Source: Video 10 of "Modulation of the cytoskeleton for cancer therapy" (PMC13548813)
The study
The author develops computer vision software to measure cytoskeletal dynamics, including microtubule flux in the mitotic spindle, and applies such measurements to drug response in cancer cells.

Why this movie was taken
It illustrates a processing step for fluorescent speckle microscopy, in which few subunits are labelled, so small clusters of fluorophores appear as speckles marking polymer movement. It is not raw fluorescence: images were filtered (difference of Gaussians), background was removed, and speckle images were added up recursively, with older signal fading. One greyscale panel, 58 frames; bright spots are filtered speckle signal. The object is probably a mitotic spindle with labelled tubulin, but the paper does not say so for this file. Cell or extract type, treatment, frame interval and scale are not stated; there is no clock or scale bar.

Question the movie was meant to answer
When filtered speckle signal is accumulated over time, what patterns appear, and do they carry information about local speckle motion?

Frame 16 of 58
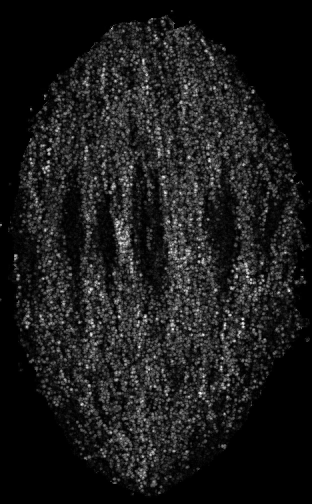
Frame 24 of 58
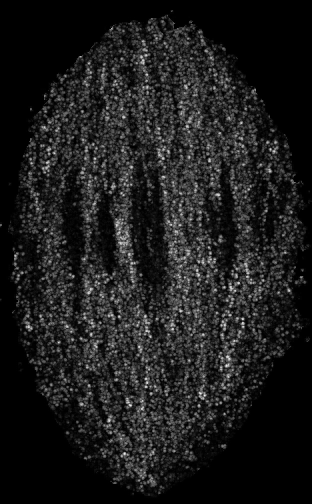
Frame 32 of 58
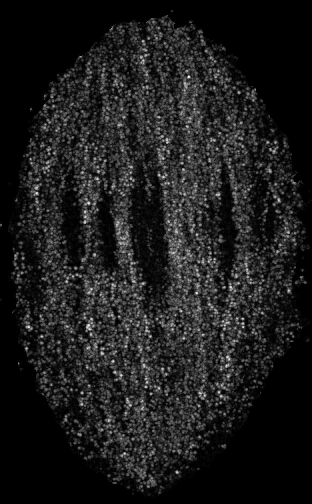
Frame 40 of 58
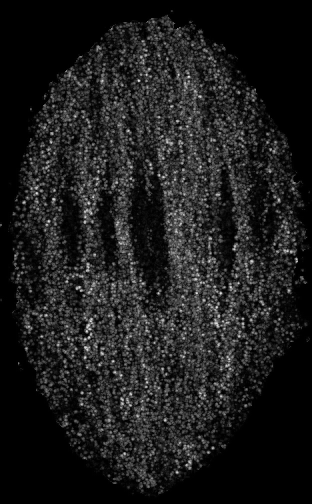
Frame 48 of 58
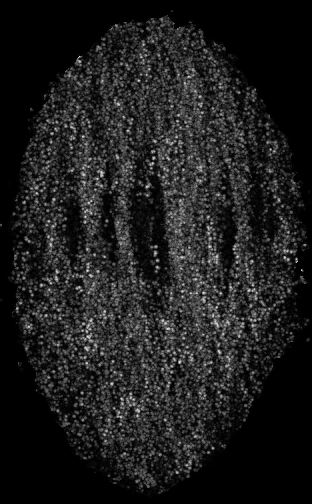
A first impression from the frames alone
One broad gap narrows to a long slit while the central gap clears. Seen: the outer gap is a broad oval in frames 1-16. Speckles then enter from its inner side, leaving a narrow slit by about frames 27-36 that runs farther toward the upper pole. Over roughly the same frames the central gap loses its faint internal rows and becomes a cleaner void. The clearing is the stronger evidence, because stored signal biases the display toward filling: a place darkens only if few new speckles arrive while old ones fade. Inference: the bundle between the gaps may be shifting sideways or widening, or chromosomes may be tilting or moving out of focus. Opposite changes in two gaps argue against simple uniform fading.

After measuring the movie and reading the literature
Two spindle gaps change oppositely, cause unknown
In one filmed spindle, one dark gap between fibre bundles narrows while another empties and later refills; the change is present in the unprocessed-in-time images, but without depth images it cannot be told whether the fibres moved or the view of them changed.

What cannot be shown comes first: this is one spindle, without labelled DNA or depth images, so the cause of the change is untested.

Long dark lanes lie between bundles at the equator. They resemble the chromosome-centred voids of mouse oocyte spindles (PMC11423871); that they hold chromosomes here is inference.

The main part of the observation holds. In the displayed movie the outer gap narrows from about 20 to 11 px, mostly between frames 16 and 22, and the central gap darkens from 17.5 to 12.3 by frame 40. Two details fail. The central gap refills by frame 58, and the outer slit does not extend toward the upper pole: its upper end stays at row 185 until frame 36 while its lower end retracts.

The film is a running sum, so I tested its input, Video 7. The change is there too. Outer width falls from 20 px [18-22] to 11 [9-12] between V7 17-24 and 25-32. Central speckles fall from 0.43 to 0.06 of the equatorial mean, then return to 0.46. Summation delays the display but does not create the change. Re-summing matches the traces only when faint filtered noise is excluded. Of five gaps, one narrows, one clears and refills, two fill late and one widens irregularly, so the pair was selected from a generally changing pattern.

Two explanations remain close. A changed optical slice (about 45%) is favoured by a spindle that turns 14 degrees in the raw film (removed by registration), by central haze falling only 3% while speckles nearly vanish, by an unshrunken blurred outline and by blurred ridges near the gaps. Against it, detected speckles keep a constant size, 3.33-3.52 px, where a 1 px blur would give 4.2-4.3, although this test sees only speckles already in focus. The left flank moves unsteadily, and the haze measure is weak.

Real rearrangement in the plane (about 40%) is favoured by walls that approach each other, a new lane beside the thick bundle and a wider gap behind the moving flank bundle. The thick bundle does not slide: its shift is 1 px (-1 to 3).

The second spindle shows no comparable pair in the frames sampled, so there is no independent repeat. The text of the source paper does not discuss gaps; Supplementary Figure S8 could not be opened.

Verdict: a real change in the in-focus pattern of one spindle, in a known type of structure, with no demonstrated cause. Low interest without z-stacks and DNA label.

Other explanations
1) Real rearrangement in the plane: flank bundle shifts inward, thick bundle gains a lane (about 40%). For: unsummed walls approach; lane beside the thick bundle rises 0.59 to 1.30 at V7 25-32; the far-right gap, behind the moving flank bundle, is wider afterwards; speckle size constant. Against: the thick bundle itself shifts 1 px (interval -1 to 3); central haze hardly falls; depth uncontrolled.
2) Rigid roll alone: included in the 45%; near-surface bundles should move one way, while early on the flanks move oppositely. Not excluded in combination.
3) Summation, fading or bleaching (about 5%): present in unsummed images; constant-input control does not match.
4) Residual misregistration (about 5%): a rigid error cannot bring two walls together.
Remainder (about 5%): other, including photodamage-driven loss of bundles; not tested.

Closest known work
PMC11423871 (opened in passages): live mouse oocyte MII spindles hold elongated microtubule voids, each centred on one chromosome, about 1 µm wide and 11 µm long. Same: elongated equatorial holes among longitudinal bundles. Different: DNA labelled, confocal, another system; the passages read do not report one void narrowing while another clears and refills. Left as new: only that time course in one spindle, with cause unknown. PMC9364240 (abstract only): speckle microscopy of kinetochore-fibre flux in human spindles. PMC6120957 and PMC9235856 (abstracts only): twisted bundles, so lateral position can depend on depth.

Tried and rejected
Unthresholded simulation failed for the central gap (r 0.17); threshold 20-30 worked, chosen after seeing the fit. Central gap width is unstable when a strand splits it. Shifts outside the equator were inconsistent, -12 to +11 px, and are not used. Raw outer-gap contrast gave no trend. Speckle size was tested as a focus measure and showed no change. The claim that the slit extends toward the upper pole failed.

